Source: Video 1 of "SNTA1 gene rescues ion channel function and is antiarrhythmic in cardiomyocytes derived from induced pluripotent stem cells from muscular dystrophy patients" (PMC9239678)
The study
The authors make heart muscle cells (iPSC-CMs) from reprogrammed skin fibroblasts of people with Duchenne muscular dystrophy (DMD) and of unrelated controls, and study their electrical behaviour, from ion currents in single cells to spread of the action potential across cell sheets.

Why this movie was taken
It is part of the optical mapping of confluent monolayers loaded with FluoVolt, a fluorescent dye that reports membrane voltage. Five round maps are labelled: i) is a control monolayer, not paced; ii) to v) are monolayers from DMD Male 1, who carries a dystrophin nonsense mutation (exon 41). In this part of the study monolayers were tested with trains of 10 pulses at 5 Hz, then 10 at 10 Hz. The colour scale is not given; warm colours probably mean more depolarised. The small square on each map marks the site of the single-pixel recording drawn in the box below. The camera ran at 200 frames per second, at about 35 °C; playback speed and spatial scale are not given, and no clock is printed.

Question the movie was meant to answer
How does electrical activity spread over time across control and DMD monolayers, and do they differ?

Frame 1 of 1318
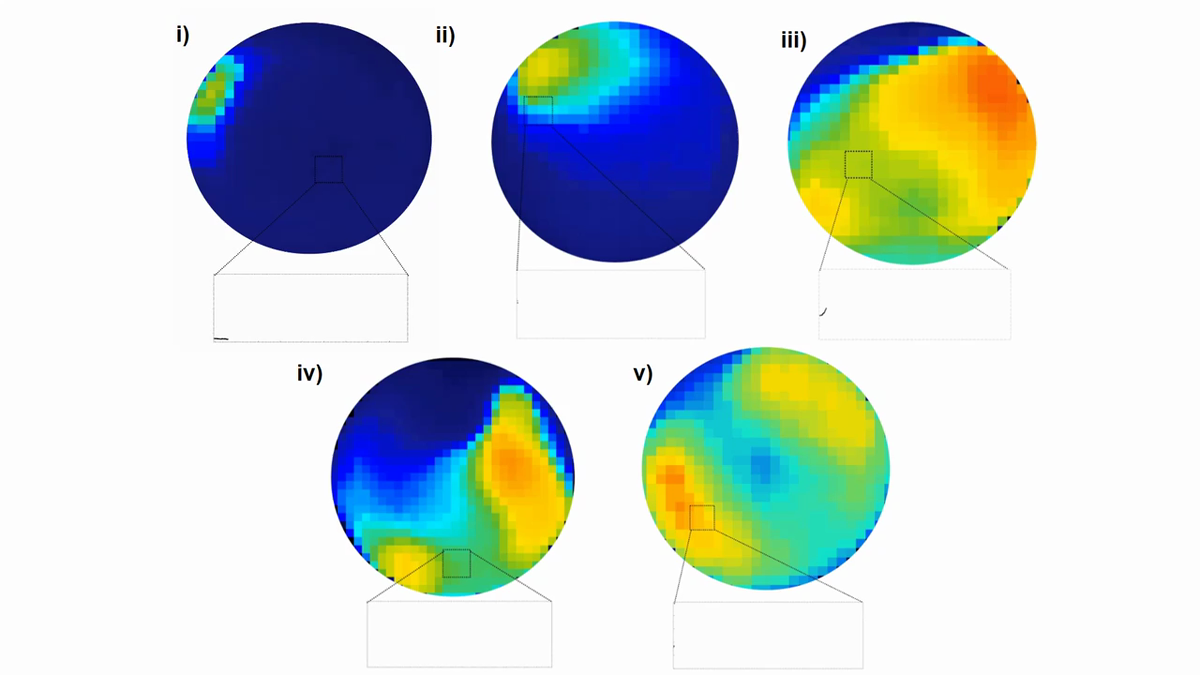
Each round map is a continuous sheet of iPSC-derived heart muscle cells, and FluoVolt reports their membrane voltage. In such sheets, sodium channels normally drive a fast upstroke, current passes through gap junctions to bring neighbours to threshold, and calcium and potassium currents then shape the plateau and repolarisation. Cells that have just fired are refractory, so a wave normally sweeps through once and dies at the edge. If conduction is slow or recovery uneven, a wave can instead re-enter recovered tissue and sustain itself. The movie asks whether dystrophin-deficient sheets are prone to this.

The colour scale is unlabelled, and one frame cannot show which end is depolarised, so only differences in phase can be read. In the unpaced control (i), nearly all cells share one state and only a small patch at the left margin differs, so a wave is probably just starting or just ending there. DMD sheet ii also has one differing region near its edge, with a more graded border. Sheet iii is divided by a sharp boundary between a crescent along its upper-left margin and the rest. Sheets iv and v each hold two regions out of phase with the tissue between them. Such coexisting phases would fit re-entry, but colliding or multiple waves could look the same, and only the direction of travel over time will tell.

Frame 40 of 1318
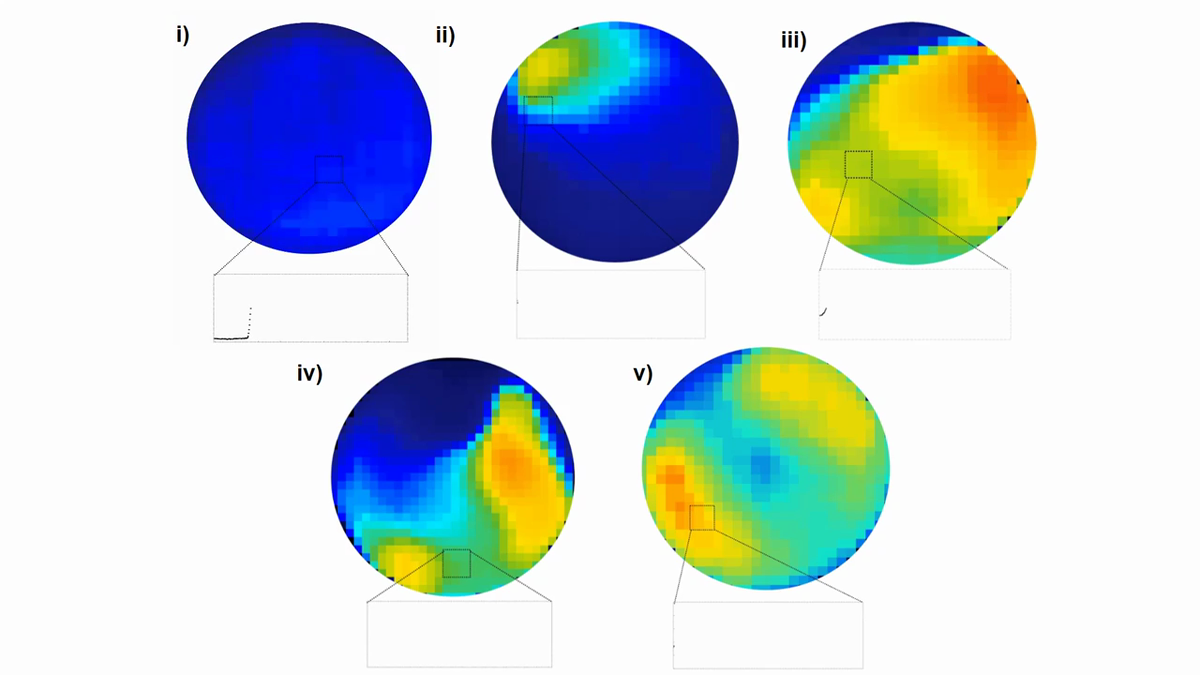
The control monolayer (i) is probably in the plateau of an action potential and beginning to repolarise. The odd patch at the left margin disappears within about 3 frames, leaving the whole sheet in one state. The cells then drift slowly and almost together toward the other state, with the lower-right cells slightly ahead. Cardiac cells depolarise quickly, as regenerative sodium and calcium current brings them past threshold, and repolarise slowly, as calcium entry wanes and potassium efflux grows. On that basis the sudden change was the last tissue firing and the slow drift is early recovery, so the cool end of the scale would be depolarised. Slow pacemaker depolarisation could also give a gradual, shared drift, so a complete beat is needed to settle this.

The sampled trace seems to disagree: it lies flat and then breaks into a steep upstroke while the map changes only gently. Its shape shows a resting phase and a fast upstroke in these cells, but map and trace are probably out of step in playback.

The DMD maps ii to v barely change and their traces do not advance, so their playback is probably held; this says nothing about conduction there.

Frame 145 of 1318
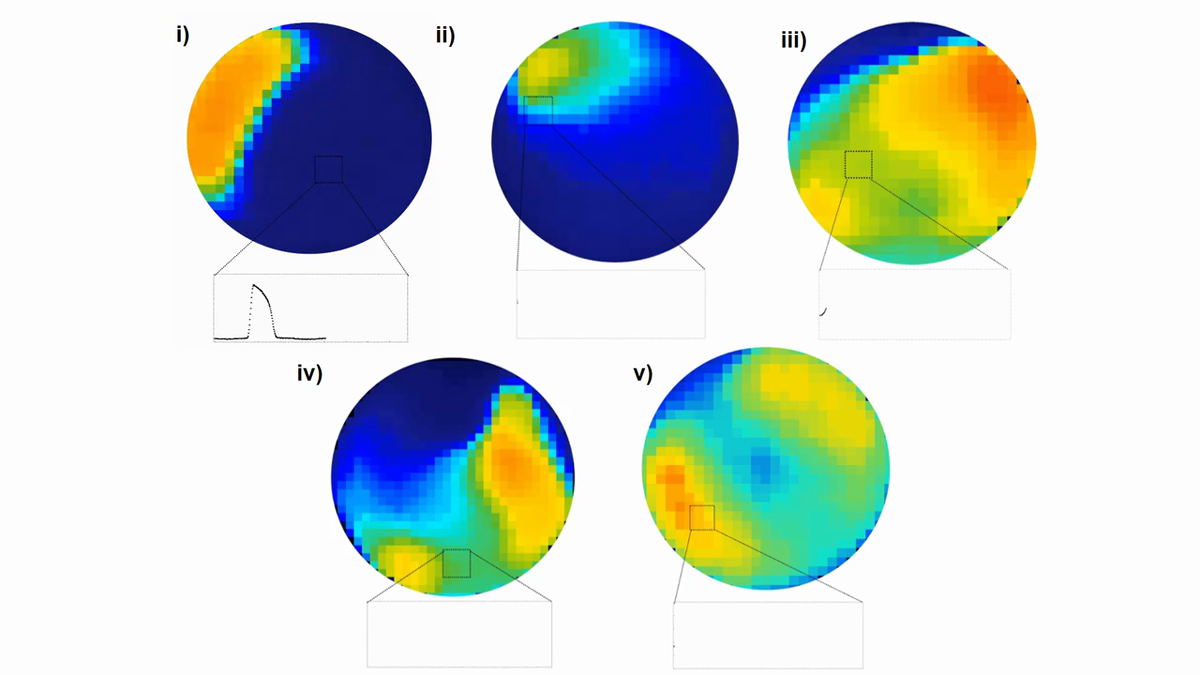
The control sheet (i) completes one action potential, rests, and fires again. Repolarisation spreads as a smooth gradient from the lower-right cells to the left margin and is complete by about frame 73. The sheet then stays uniform for about 60 frames, as expected of diastole. A sharp front next enters at the lower right and crosses most of the sheet within about 9 frames, leaving only the left margin unexcited. A slow, graded change one way and a fast, sharp-edged change the other match repolarisation and upstroke, so cool probably marks depolarised cells and warm marks resting ones.

The trace has the same asymmetry, rising within a few samples and falling more slowly as potassium currents outlast calcium entry. It has no upstroke yet at the new front, so map and trace are offset, and the scale remains an inference.

The opening marginal patch was then the last tissue awaiting excitation. Cells activated first recover first, so one broad wave crosses toward the left each beat, without re-entry; the outer ring of the sheet shows no circulating front.

The DMD sheets (ii to v) remain held.

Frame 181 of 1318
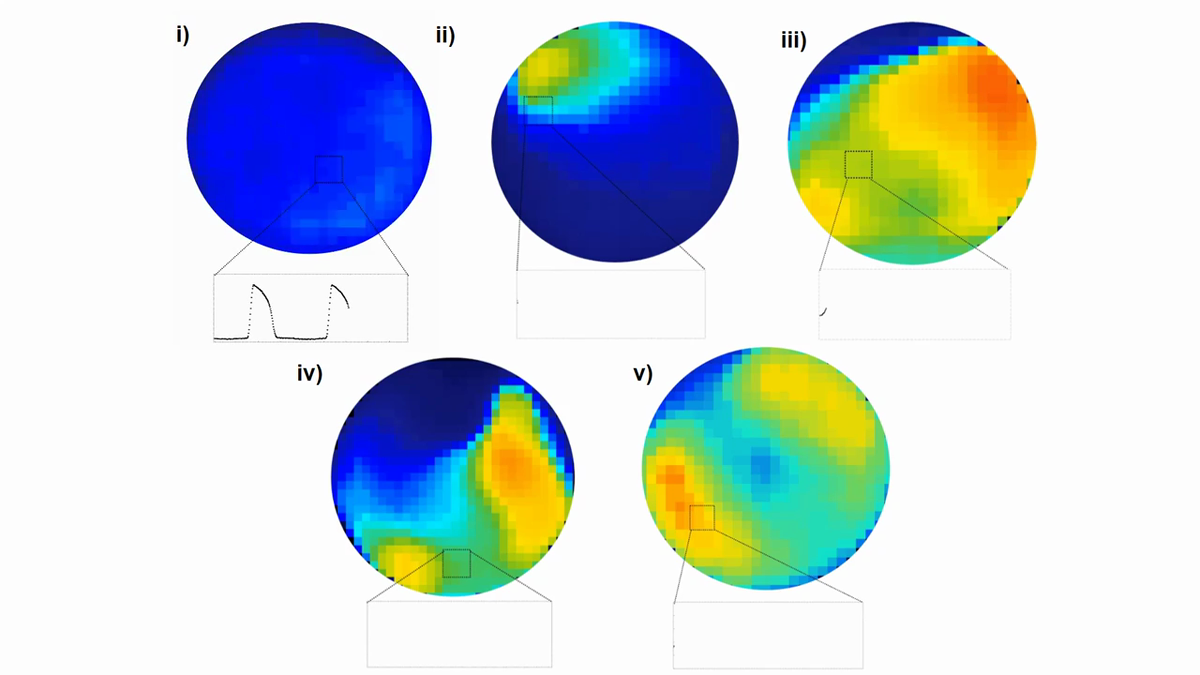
The control sheet (i) completes excitation and enters the plateau of its second action potential. The last unexcited cells at the left margin fire, leaving no resting tissue for the wave to re-enter, so the beat ends there. At the sampled site, a steep upstroke reaches about the same height as the first, suggesting that the inward current, probably mostly sodium, had recovered fully during diastole.

The cells then lose voltage slowly, as expected while calcium entry wanes and potassium efflux grows. As the trace bends down, the map begins a faint, gradual shift away from its excited state, most advanced at the lower right. This fits the earlier recovery gradient and strengthens the reading that cool means depolarised here, although the trace still lags the map slightly. Cells there probably recover first because they fired first, but shorter local action potentials could also contribute.

The DMD sheets (ii to v) remain held, so no comparison is possible yet.

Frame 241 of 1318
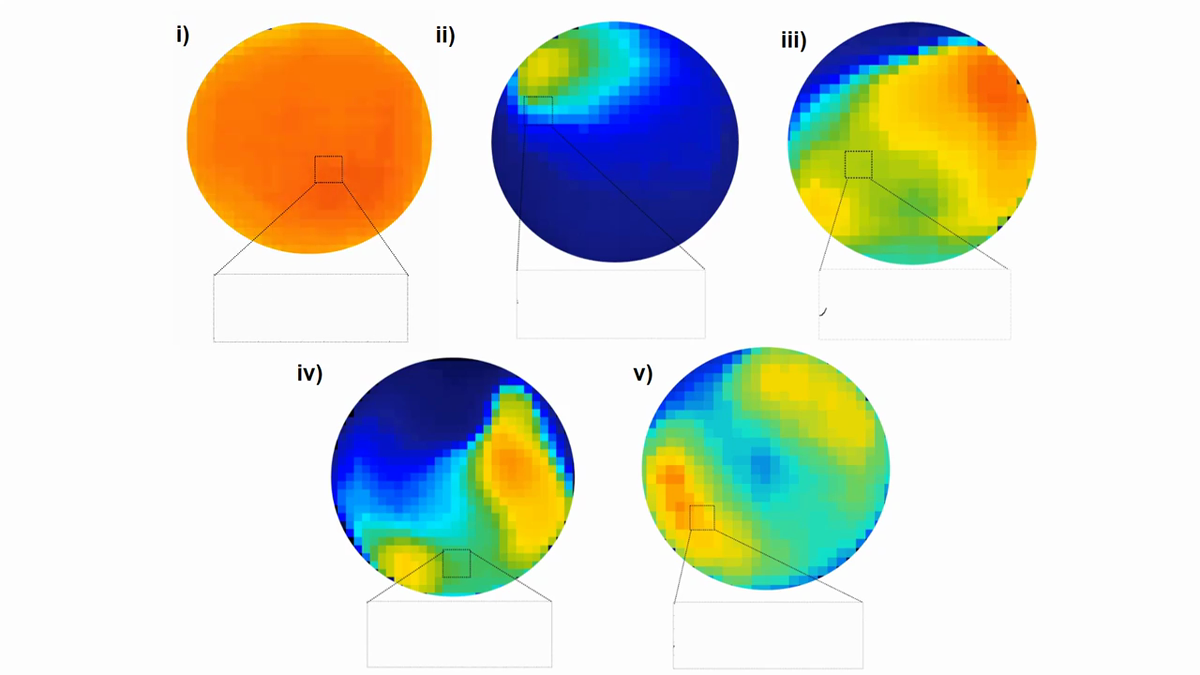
The control sheet (i) repolarises in an orderly sweep and returns to diastole. Recovery starts in the lower-right cells, crosses the sampled site and reaches the left margin last, the same order as in the previous beat. The sampled trace falls to baseline in the same way, but about 10 frames before these cells recover on the map, although its upstroke came about 10 frames after theirs. Map and trace therefore run at different rates, and action potential duration cannot be compared between them. Their matching shapes, rather than their timing, support the reading of cool as depolarised.

The slow early decline followed by a faster fall fits calcium current inactivating while outward potassium currents, probably including hERG-type current, take over. The gradient is smooth, without islands of delayed recovery, as expected where gap junctions even out voltage between neighbours.

The whole sheet then stays uniformly polarised, and the trace lies flat with no visible afterdepolarisation until its box empties, probably because the plot restarts. With no excited region left, nothing sustains re-entry; the next beat will need a new trigger. Sheets ii to v remain held.

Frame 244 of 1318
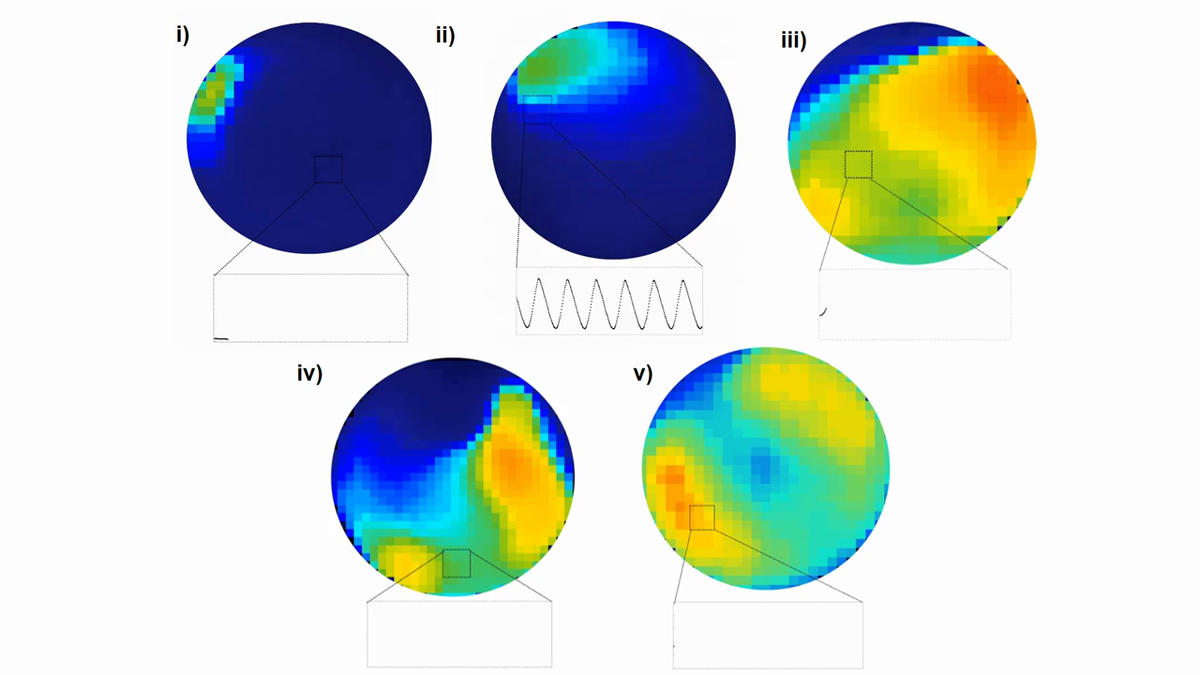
Sheet ii gives the first view of DMD tissue over time: its sampled cells fire about six times in a row, and each recovery runs straight into the next upstroke, with no flat diastole. Peak height and spacing are nearly constant, so the cells are following a stable rhythm, and each rise is somewhat steeper than the fall, as expected when inward current outpaces potassium-driven repolarisation. The control trace rested between beats, though the two time axes may differ.

A wave circling back into just-recovered tissue would produce this pattern, but so would a fast focus or captured pacing. One site cannot separate them, and the trace appears all at once, so it is probably a completed recording shown as this clip starts. The map's small change does not yet reveal a direction of travel.

The control sheet (i) has not fired again: its map and short flat trace jumped back to the opening image. Sheets iii to v remain held.

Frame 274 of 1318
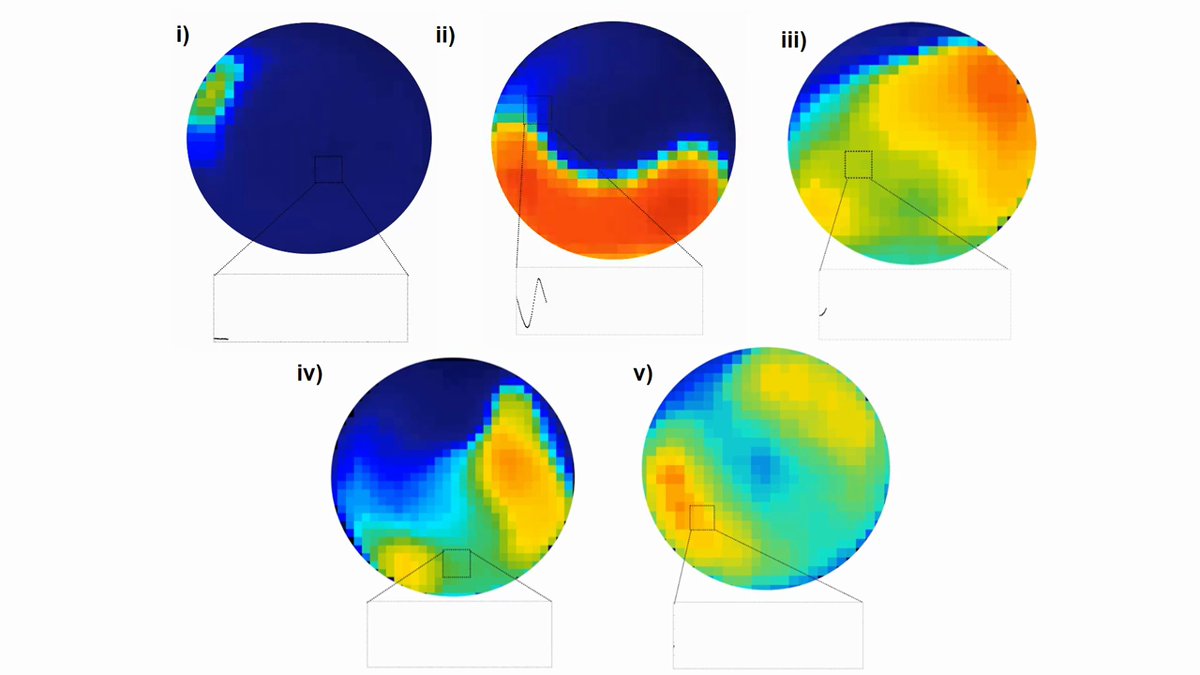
The DMD cells of sheet ii pass a wave from the upper-left margin toward the opposite edge, and the next beat starts almost as soon as tissue there has recovered. Repolarisation begins beside the sampled site and spreads as a smooth gradient, while the sampled trace falls to its trough. A sharp upstroke front then appears at the same margin and sweeps more than halfway across, and the trace climbs, peaks and starts down. This again supports cool as depolarised; the differing patch in the opening image of ii was the earliest tissue to recover.

When the new front appears, the far cells are still finishing recovery, so the sheet has almost no shared diastole. The cells of the left margin are also still depolarised then, and the new front first shows as a thin strip of excited tissue leading up from them along the upper-left edge. From there it passes clockwise along the margin and, faster, through the middle. Current re-entering the recovered upper left from that late margin would explain this start. A fast focus or captured pacing beside it would also do so, and one cycle cannot separate them. Sheets i and iii to v remain held.

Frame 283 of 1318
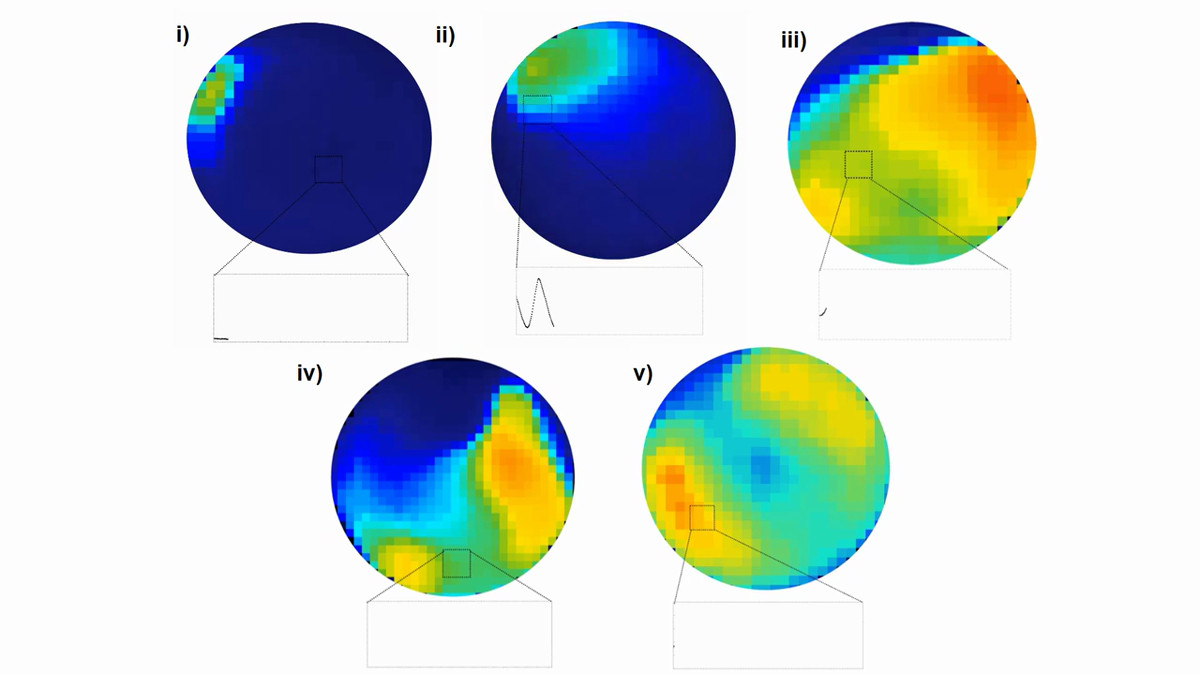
The DMD cells of sheet ii finish one excitation wave and begin recovering from where it started. The front reaches the far margin, with the lower-right cells firing before the last strip along the lower edge. That strip shifts slightly toward depolarisation before the front arrives, probably because gap-junction current from excited neighbours brings it toward threshold, though blurring of the map could look similar.

The left-margin cells are also among the last to fire, about 20 frames after the upper-left cells directly beside them, and at first only partly. Neighbours this close with so large a delay imply slow conduction or block between them. Late excitation therefore ends next to the place where the wave began, as it would in a circuit around the margin; so far the front has not passed back into the upper left, so a focus or captured pacing there is not excluded.

Recovery deepens as a smooth gradient from the upper-left cells. These began recovering faintly while the far cells were still unexcited, so crossing the sheet takes up much of an action potential.

The sampled trace is already near its trough while its cells look only partly repolarised, so here the trace runs ahead of the map. The other sheets remain held.

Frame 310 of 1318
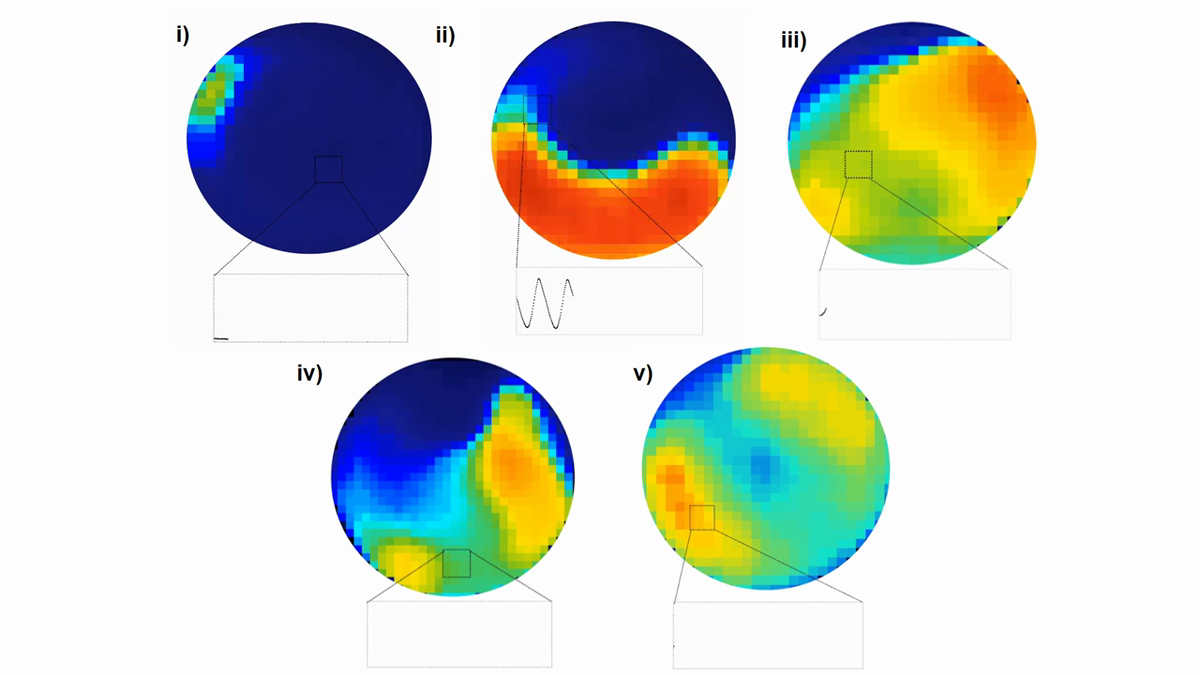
The DMD cells of sheet ii repeat the previous cycle almost exactly, about 37 frames later. Repolarisation spreads from the upper-left cells across the sheet, and a new upstroke appears at that same margin while the left-margin cells are still depolarised. Excited tissue there extends upward along the edge into the newly recovered upper left, and the front then leaves this strip. This is what a wave re-entering through the left margin would do, and its return at the same place strengthens that reading; a focus or captured pacing at the junction remains possible.

The front creeps at first, with less than a tenth of the sheet excited after about 6 frames, then accelerates through the middle and excites more than half by the end. A slow start could reflect sodium channels not yet fully available in just-recovered cells, or a small source of current loading many resting neighbours. Both flanks lag behind the middle, perhaps through weaker margin coupling. The far cells finish recovering before the front arrives, so nothing stops it there.

The sampled trace climbs and peaks just before its cells look fully excited, so it still runs ahead of the map. The other sheets remain held.

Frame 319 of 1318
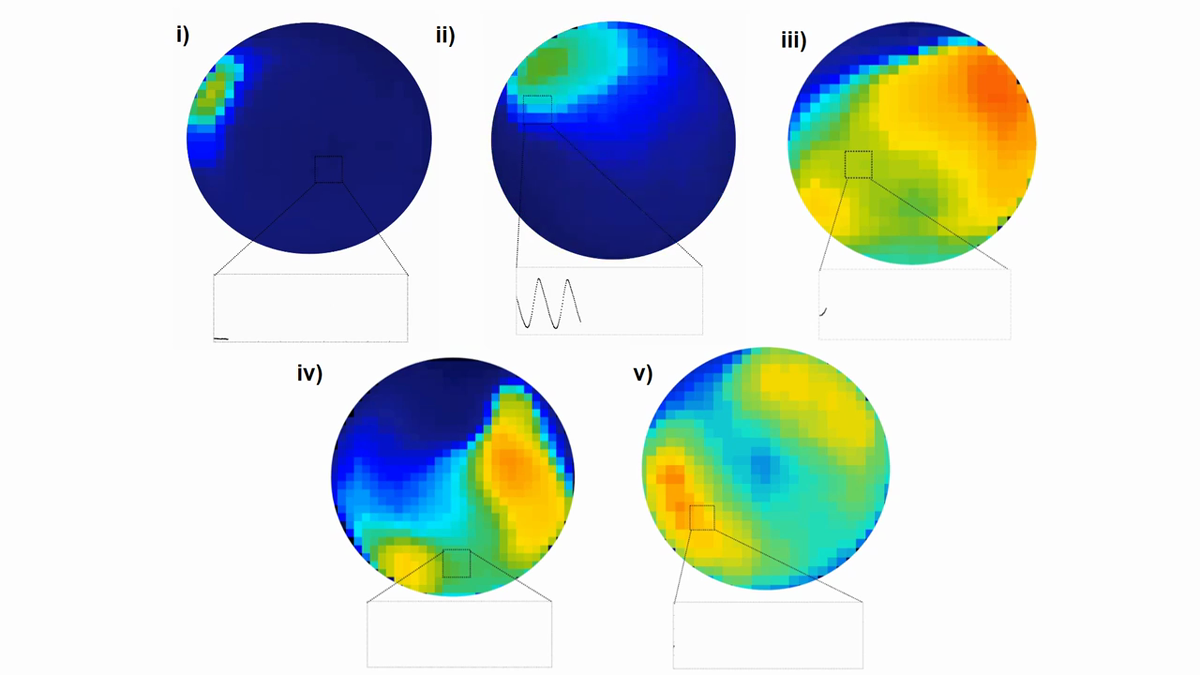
The DMD cells of sheet ii complete another wave and begin recovering from the upper-left cells, much as in the previous cycle. The lower-right margin fires first, then the remaining lower strip excites almost together. That strip again drifts toward depolarisation beforehand, which strengthens the idea that gap-junction current primes it. At the sheet's edge there are no further cells to load, so the current is less diluted, which probably helps the last cells fire quickly.

Cells on the left flank near the sampled site are late to excite. Those bordering the upper left stay at intermediate voltage and soon recover, as expected at a zone of poor conduction or block, while the margin just below them becomes fully depolarised. The sheet's last excitation thus again ends beside its entry site, which keeps a marginal circuit possible.

The sampled trace falls almost straight toward its trough, without the slower early decline of the control. Fast firing commonly shortens the plateau, so this need not be a direct effect of dystrophin loss, and the time axes may differ. The other sheets remain held.

